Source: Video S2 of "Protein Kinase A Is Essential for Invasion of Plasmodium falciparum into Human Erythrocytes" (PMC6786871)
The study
The authors made a P. falciparum line (NF54 PfPKAc:loxP) in which rapamycin activates a split Cre recombinase (DiCre) to excise the gene for the catalytic subunit of protein kinase A, PfPKAc. They test what this kinase does in the parasite's cycle in human erythrocytes.

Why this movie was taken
It is one of the live-imaging movies used to follow merozoites after schizont rupture; this one shows the rapamycin-treated condition, with DMSO-treated parasites as the control in another movie. Parasites were treated from the ring stage; late schizonts were magnetically purified and added to fresh human erythrocytes just before imaging at 37°C. Bright-field only, greyscale, with no fluorescent marker. No clock, scale bar or labels are visible in the two frames supplied; frame interval and scale are not stated. The first and last frames do not obviously show the same field, so there may be a shift or cut; this is unsure.

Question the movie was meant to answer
What happens between merozoites and erythrocytes, and to the erythrocytes' shape, when the parasites have been treated with rapamycin?

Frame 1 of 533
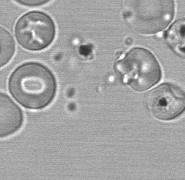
Merozoites have already been released here and at least one erythrocyte is strongly deformed, so the film opens after a rupture, with invasion attempts possibly under way. A compact dark clump lying free between cells is probably haemozoin in the residual body of a burst schizont, and the small round bodies scattered around it are probably its merozoites, looking dark or bright depending on focus. Beside them, one erythrocyte is dented and puckered, with merozoite-sized bodies at its margin and over its surface; a single frame cannot show whether they are attached, pushing in or inside. The neighbouring cell with one central pigment mass looks like an intact schizont. Several other erythrocytes keep smooth, round outlines, though one has a creased centre.

Normally, a merozoite attaches, deforms the host membrane, reorients its apex, and secretes rhoptry and microneme proteins. AMA1 binds the RON complex to form a tight junction, through which the actomyosin motor drives entry within tens of seconds; the erythrocyte often then turns spiky (echinocytosis). In other work, PKA phosphorylates the AMA1 tail, a step needed for invasion. Rapamycin should have removed PfPKAc, although bright-field cannot confirm excision. The test is which of these steps merozoites still complete without it.

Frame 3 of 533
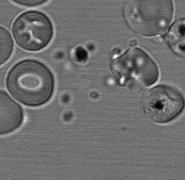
The erythrocyte beside the merozoite cluster is still being deformed, so at least some rapamycin-treated parasites probably attach and pull on the host membrane. Its puckered side stays closely associated with merozoite-sized bodies, while its outline changes from rounded to angular and the margin facing the neighbouring schizont becomes a pale, notched lobe. Adhesin binding coupled to the parasite actomyosin motor could produce such local, changing dents, although the cell may also be tilting or folding out of focus.

A merozoite that was separate from this cell's upper edge now lies against it, perhaps a new contact. No merozoite can be seen crossing the membrane, and the cell has no even crown of spikes, so neither entry nor echinocytosis is evident yet.

The free merozoites shift relative to the cells, probably by Brownian motion or flow, since merozoites do not swim. The smooth erythrocytes nearby keep their shapes, and the schizont remains intact, so the strong deformation is local to the cell with merozoites clustered on it.

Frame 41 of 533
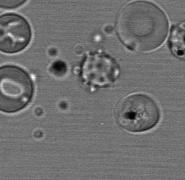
The attacked erythrocyte has become an echinocyte, so its merozoites have probably gone past simple attachment. Crenation grows straight out of the strong deformation: the first blunt points rise at about frame 4 and a crown of coarse spikes surrounds the cell by about frame 10, roughly 6 seconds later. The cell then stays spiky while becoming rounder, with shorter, more even bumps. Whole-cell crenation goes beyond local pulling. In other work, it is tied to rhoptry discharge, needs calcium outside the cell, and still occurs when AMA1–RON2 binding is blocked (PMC4344246). Echinocytosis therefore does not prove entry. In normal invasions it usually starts about half a minute after entry is complete (PMC4344246); no entry precedes it in these frames, although earlier contacts were not filmed. Small bodies remain at the margin, some probably merozoites still outside, but the bumps could hide a parasite within.

A merozoite reaches the edge of a smooth erythrocyte nearby, and what is probably the same one then appears as a bright spot over that cell's rim and stays there. On the large smooth erythrocyte, a second small body ends at the rim after others have passed over the cell's face. Neither host crenates, which fits weak or early attachment, or bodies simply resting against them. The pigmented neighbour, probably a schizont, loses its crease but remains unruptured.

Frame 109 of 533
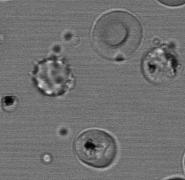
The attacked erythrocyte stays an echinocyte throughout, so the host's response outlasts the first contacts. Its sharper spikes give way to a rounder, beaded margin, perhaps early relaxation or only a change of tilt, and it has not regained a smooth disc. Merozoite-sized bodies still sit at its edge or just outside, and none visibly crosses the membrane. This fits parasites that trigger crenation yet stall before entry, though the bumps could conceal one inside. Several dark bodies between the cells come to hold fixed places while the cells drift past. They have probably settled onto the glass, so a cell lying beside one of them is not evidence of adhesion.

The large smooth erythrocyte keeps a merozoite-sized body at its rim as it drifts, which suggests stable adhesion. It neither crenates nor shows a parasite moving inward, so this contact may not have reached rhoptry discharge.

The free pigment now resolves as haemozoin within a small clear sphere, strengthening its identity as a residual body. The probable schizont's crease returns, so its earlier loss was no lasting change; the cell remains unruptured. Another cell with dark patches, rough on one side with small bodies nearby, drifts further into view, its state unclear.

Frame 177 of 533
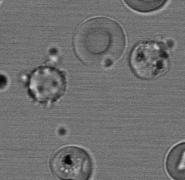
The attacked erythrocyte remains in its echinocytic response, with its host membrane still not restored to a smooth disc. It goes from an irregular, coarsely spiked outline to a rounder one with shorter bumps, probably a shift toward a spheroechinocyte rather than recovery, since no central dimple returns. A small bright body, probably a merozoite, stays on its margin and turns with the cell, moving round together with a surface spike. This supports real adhesion, but the body does not sink in, as expected if attachment and host signalling proceed while entry stalls.

The large smooth erythrocyte keeps its merozoite at the rim without denting or crenating. It also drifts against a dark body that had been holding still on the glass; that body then disappears from its place, and a bright body, probably the same one, drifts off without binding. The rough cell beside it has several shifting dark patches, which could be pigment within it or merozoites over it. The probable schizont flexes around its crease but does not rupture.

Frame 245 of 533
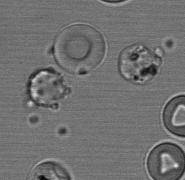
The attacked erythrocyte stays in its echinocytic response about 4 minutes after crenation began, with no sign that the host membrane is relaxing. That duration is not abnormal in itself, since echinocytosis usually lasts 5–10 minutes after a successful invasion (PMC4344246). The bright merozoite still sits on its margin, shifting back and forth as the cell rocks without sinking in, which strengthens the case for durable adhesion without entry. Late in the interval, one side shows larger, rounded knobs. These may be blunt spicules seen in profile or attached merozoites, and bright-field cannot separate them.

The large smooth erythrocyte keeps its rim merozoite, now seen more in profile. It also drifts against a dark body that has not moved from its place between the cells, probably one stuck to the glass, so this second contact is a passing cell rather than a merozoite's attack. Neither contact dents or crenates it; only the rim merozoite bears on whether attachment alone triggers the host response.

The rough cell turns late, and its dark patches largely move with it, so they are probably attached to or inside it rather than drifting over it. The small dark body beside it keeps its place as the cell moves away, so that body was probably never bound. The probable schizont drifts partly out of view, without visible rupture.

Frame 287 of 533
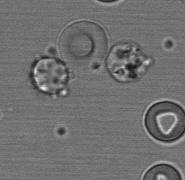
The attacked erythrocyte persists as an echinocyte and looks more like a spheroechinocyte: its margin becomes nearly circular, with short, even bumps and no dimple, although it grows no smaller. The large knobs on one side recede as the cell apparently turns. One gives way to a bright, merozoite-like body, which favours an attached merozoite over a blunt spicule there. The first bright body stays at the edge until late, when a bright patch appears just within the outline nearby. That could be the merozoite rolled over the cell's face, so it is not evidence of entry.

The large smooth erythrocyte keeps its longer-held rim merozoite as it tilts and shifts. The dark body on its other side holds its own place while the cell drifts on and off it, ending slightly apart, so that contact is not adhesion. Neither provokes crenation.

The rough cell drifts against this erythrocyte and finishes with a pointed projection carrying a bright body. Adhesion pulling on its membrane is possible, but turning could expose the same profile, since its dark patches rearrange simultaneously.

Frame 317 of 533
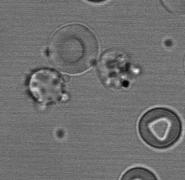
The attacked erythrocyte stays crenated and shows no recovery a little over 5 minutes after crenation began, still within the usual span of echinocytosis. Other erythrocytes in the same medium keep smooth rims and dimples, so the crenation is more likely a local response to merozoites than an effect of the medium. Two bright, merozoite-like bodies on its margin fade and reappear as the cell rocks, but both are outside the outline at the end. The bright patch seen earlier was therefore probably a body over the cell's face, and the case for adhesion without visible entry holds.

The large smooth erythrocyte's long-held merozoite shifts roughly 20 degrees along the rim and now sits where this host meets the rough cell, through nearly the whole interval. It was on this rim before the rough cell arrived, so it is more likely bound than trapped between the two. At the opposite rim, the cell drifts back onto the dark body that keeps its place on the glass. Neither contact dents or crenates this host.

The rough cell turns, revealing a compact, very dark body that stays with it. This could be haemozoin, which revives the idea of a pigmented, infected cell, perhaps a schizont. Its projection flattens and returns during turning, which weakens the case for active pulling.

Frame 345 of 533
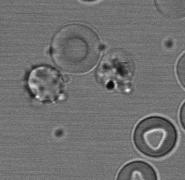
The attacked erythrocyte remains in its echinocytic response, its short spikes and missing dimple unchanged. Its lower marginal bodies again brighten and fade as it rocks; one remains clear at the end while the other is hard to separate from the crenated rim. Neither visibly sinks in.

The rough cell turns by roughly an eighth of a turn, and its very dark body and bright marginal body travel round together. This supports both being bound to or inside the cell. The dark body could be haemozoin, but whether this is a schizont or an erythrocyte carrying parasite remnants stays open.

The merozoite on the large smooth erythrocyte moves about 35 degrees along its host's rim. It circles that host in the opposite sense to the rough cell's turning, as a bound body would if two touching cells rolled against each other, although the host's own rotation cannot be seen and sliding or gliding is possible. The dark body at the opposite rim has not moved; the cell merely shifts against it, so this is not a tethered contact. The smooth erythrocyte neither dents nor crenates.

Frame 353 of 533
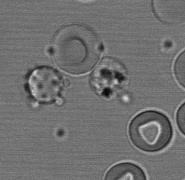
The rough cell's bright marginal body is losing its close contact, so it is probably loosely attached or tethered rather than firmly held. It sits at the edge at first, then moves outward over the last few frames and ends just outside the outline, with only a faint possible link. It is therefore not inside the cell, and the earlier shared rotation showed attachment at most. Meanwhile the cell turns and rounds in profile, and its dark patches resolve into three clumps. The formerly compact, very dark body becomes irregular, so its darkness depended partly on focus and it is less secure as haemozoin.

The attacked erythrocyte stays crenated. Both lower marginal bodies are again distinct outside its rim, which continues to favour adhesion without visible entry. The large smooth erythrocyte tilts, keeping its bound merozoite on one side while the stationary dark body still lies against the other. The bound one looks tapered at the end, but tilt or focus could explain that as well as reorientation, and this host neither dents nor crenates.

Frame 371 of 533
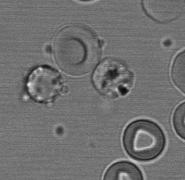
The merozoites on the attacked erythrocyte hold on, while the bright body beside the rough cell comes away. The echinocyte turns by roughly 20 degrees, and its two marginal bodies travel round with it, as does a small ring-like body on another part of the rim, perhaps a third merozoite or a membrane vesicle. This shared turning supports real binding. One body dims, but none visibly sinks in, and the spikes persist, still consistent with host signalling without completed entry.

The rough cell's released body drifts around it opposite to the cell's own turning, then blurs away, so any remaining tether must be slack; it most likely detached. The cell keeps one compact, very dark clump near its rim as the others blur, which makes haemozoin somewhat more plausible again.

The large smooth erythrocyte retains its bound merozoite without denting or crenating, and begins to shift away from the stationary dark body on its other side. The bound one loses its tapered shape, so it gives no evidence of reorientation. A nearby erythrocyte without visible merozoites merely rotates, keeping its smooth rim and triangular dimple.

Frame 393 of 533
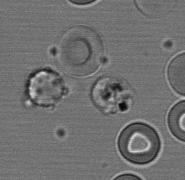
The large smooth erythrocyte still holds its merozoite-sized body after the rough cell has drifted clear of it, so trapping between the two cells does not explain that contact. The body is probably bound to the smooth host, but not at a fixed point: it moves about 20–30 degrees along the rim. That suggests shifting adhesion, perhaps sliding, gliding or rolling, rather than a committed junction, although turning and tilting of the cell may account for the movement. On the opposite side, the dark body keeps its place while the cell moves off and back, leaving a variable gap, so it is probably not attached. This host neither dents nor crenates.

The attacked erythrocyte remains an echinocyte with bodies on its margin. The ring-like one ends closer to the rim, but the cell has also changed focus, so this is not evidence of entry.

The rough cell's darkest clump stays compact throughout while the others split and rearrange, which strengthens the case for haemozoin. Its released body does not visibly reattach.

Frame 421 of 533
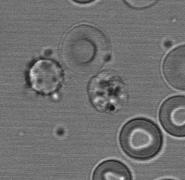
The large smooth erythrocyte drifts off the dark body on one side, which stays where it was, so the widening gap is the cell leaving a body stuck to the glass rather than a merozoite losing its hold. The echinocyte now approaches that same body, without evidence of attachment there. The merozoite on the other side does move with the smooth host, and shifts between rounded and elongated profiles, ending partly over the cell margin. Tilt can explain this, and without a dent or progressive inward movement it is not evidence of entry.

The attacked erythrocyte remains an echinocyte, with short spikes and no dimple. As it rocks, one lower marginal body fades while the other brightens outside the rim, and the ring-like body disappears from the profile. It may have rolled out of view or detached, so internalisation cannot be inferred.

The rough cell turns about 30 degrees and touches the smooth host again. Its darkest clump travels with it, as haemozoin held inside would, but looks smaller and paler at the end as the surrounding grains rearrange with changing view. Nearby erythrocytes without visible merozoites stay smooth.

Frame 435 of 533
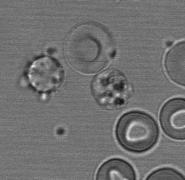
The merozoites on the attacked erythrocyte remain bound as it turns by nearly 30 degrees. The bright body travels round with the spicules, and a paler one emerges farther along the rim in the same direction, probably the one that had faded. Both remain outside, and the short spikes persist without a dimple, so durable adhesion and host crenation continue without visible entry.

The dark body once beside the smooth host now lies close to this echinocyte's rim, but it does not travel round with the cell and stays in its old place. It is probably stuck to the glass rather than held by either cell.

The smooth host's merozoite shifts back outward from over the margin to the rim, as changing tilt would produce and entry would not. A different smooth erythrocyte drifts up against another stationary dark body; neither host dents or crenates.

The rough cell's darkest clump alternates between compact and broad or mottled, so haemozoin remains plausible but unproven.

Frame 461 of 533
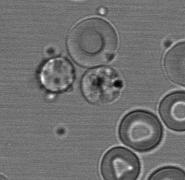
The merozoites on the attacked erythrocyte stay sorted into truly bound bodies and a stationary one: the bright body travels with the echinocyte as that cell drifts toward the smooth host, while the dark body near its rim keeps its place on the glass and is merely passed. The paler body fades from view, and a small ring-like body reappears on the opposite lower rim. The host stays crenated without a dimple, and nothing visibly enters, still consistent with a stall after host signalling.

A free bright body passes over the large smooth erythrocyte, touches its far rim, then sits just clear of it; the host neither dents nor crenates. That host's bound merozoite moves about 20–30 degrees along the rim and ends tapered and slightly inside the outline. The touching rough cell turns roughly 60 degrees the opposite way, so the two cells may be rolling against each other, carrying an attached body round; this is not evidence of entry. The rough cell's darkest clump turns with it, supporting a bound or internal structure, possibly haemozoin.

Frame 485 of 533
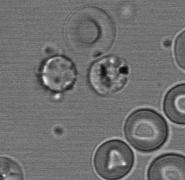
The large smooth erythrocyte carries its merozoite away as it separates from the rough cell, so the contact does not depend on that neighbour. The body moves from over the margin to the outer rim, briefly overlaps again, and ends at the rim beside the rough cell. This reversible shift suggests a mobile or tethered attachment seen at changing tilt, not entry.

Other contacts prove not to be adhesion. The bright body near the far rim drifts off and blurs without binding. The dark body against another smooth erythrocyte has kept its place throughout, and the cell simply moves away from it, as expected of a body stuck to the glass. Neither host dents or crenates.

The echinocyte keeps its bright merozoite outside its margin, with spikes persisting and no dimple, still consistent with a stall after host signalling. The stationary dark body remains nearby, unattached as far as can be seen. The rough cell turns slightly, carrying its dark rim clump with it, while its central patch lengthens, probably with changing view. A creased cell with a central spot drifts into view, perhaps the earlier schizont, still intact.

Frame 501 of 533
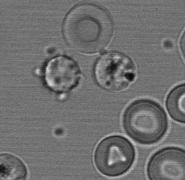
The attacked erythrocyte stays in its crenated state, and at least one merozoite remains bound outside it. The bright body keeps its place on the margin, while a second emerges on an adjacent part of the rim, fades, then ends bright and distinct. The cell barely turns in the focal plane, so rocking probably exposed a body already attached, perhaps the paler one seen earlier, though a new arrival is possible. Neither sinks in. The dark body nearby has not left its fixed place on the glass and shows no sign of attachment.

The large smooth erythrocyte meets the rough cell again, with its own body at the junction. That body flattens and pales there without denting the host, so squeezing or defocus explains this better than entry. The rough cell turns by roughly 35 degrees, carrying its rim clump along while its central patch splits and re-forms as the view changes.

The creased cell now shows a dark, grainy central mass, which strengthens the case for an intact pigmented schizont. Erythrocytes without visible merozoites keep their smooth rims and dimples.

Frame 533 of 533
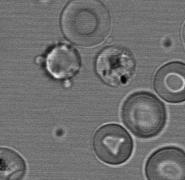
The attacked erythrocyte ends the film still crenated, nearly 9 minutes after crenation began, with at least two merozoites outside it, so attachment and host signalling persist without visible entry. The lower bright body fades from view, then returns on the margin, while the one on the side ends ring-like but still external. The echinocyte drifts toward the smooth host and over the dark body stuck to the glass, so their apparent merging is overlap rather than new binding. In other work, echinocytes recover in 5–10 minutes after normal invasion but often stay crenated far longer when AMA1–RON2 binding is blocked (PMC4344246); this film is too short to tell those apart.

The large smooth erythrocyte keeps its merozoite as the rough cell separates. The body stretches dark over the margin, then ends pale and round just outside, another reversible change that argues against entry. Uninfected-looking erythrocytes flatten briefly where they touch and round up again, showing passive elasticity rather than crenation. The rough cell turns about 40 degrees with its dark clump, and the probable schizont remains intact.

Overall, this fits a block after rhoptry discharge but before entry is completed. In other work, merozoites lacking PfPKAc still deform and crenate erythrocytes and seem to stop at or after junction formation (PMC6530879). Missing AMA1 tail phosphorylation could explain that, although bright-field cannot show the mechanism.

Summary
Merozoites released by schizont rupture attach to an erythrocyte, deform its membrane, discharge rhoptries and then normally drive themselves in through an AMA1–RON junction. The film runs at about one frame per second: an adjoining crop of the same recording (Movie S3) carries a clock and matches it frame for frame, starting 28 frames later. At frames 1–3, after a rupture, merozoite-sized bodies clustered on one erythrocyte, which was locally dented and puckered. Crenation began at about frame 4 and surrounded the cell by about frame 10, roughly 6 seconds. The cell then rounded toward a spheroechinocyte and stayed crenated to frame 533, nearly 9 minutes. At least one body was attached outside it for much of the film, with two clear at frame 533, and none visibly entered. A large smooth erythrocyte carried one body from about frame 41 to the end without denting or crenating, and the probable schizont did not rupture.

Not every contact was adhesion. Three dark bodies kept fixed places, two from about frame 41 and one from about frame 80, while cells drifted onto, off and over them. They are probably stuck to the glass.

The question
The movie answers it partly. Rapamycin-treated merozoites attached, and one erythrocyte deformed strongly (frames 1–3), became echinocytic (frames 4–10) and remained so (frames 177, 353, 435 and 533). Bodies stayed outside its margin, and I saw no entry. This fits a block after host signalling but before entry is completed. In other work on merozoites lacking PfPKAc, deformation and echinocytosis were as frequent as in controls but no invasion occurred, and the block lay at or after junction formation (PMC6530879). Loss of AMA1 tail phosphorylation could explain it, but that mechanism is not visible here. Limits are that only one erythrocyte crenated, its bumps could hide an internal parasite, early contacts preceded filming, and neither gene excision nor a control is shown in this film.

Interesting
First, the attacked erythrocyte's apparent diameter was roughly a fifth smaller by frame 41 and then held steady, without a dimple returning. This could mean sphering, membrane loss or dehydration. Echinocytosis normally lasts 5–10 minutes, but often persists beyond 30 when AMA1–RON2 binding is blocked, perhaps because rhoptry material stays in the outer membrane leaflet (PMC4344246). I am fairly sure of the rounding, but not of its cause, and the film ends too soon to show delayed recovery. Longer filming beside the DMSO control, volume imaging and calcium-free medium would test it.

Second, one body moved with the large smooth erythrocyte and up to about 120 degrees along its rim and back, without crenation, at times opposite to the turning of the touching rough cell, as if the two cells rolled together. In the adjoining crop, another smooth erythrocyte likewise kept a body at its rim to the end without crenating. Attachment may be separable from rhoptry discharge, or these parasites may be spent. I am moderately sure the bodies are bound. Labelled merozoites, a rhoptry-discharge reporter and receptor-blocking antibodies would help.

Third, the rough cell kept several dark clumps that turned with it. It may be an abnormal schizont or an erythrocyte coated with merozoites after an earlier attack. I am unsure which. Polarised light would identify haemozoin, and DNA and erythrocyte-membrane dyes in three dimensions would show whether parasites lie inside or outside.

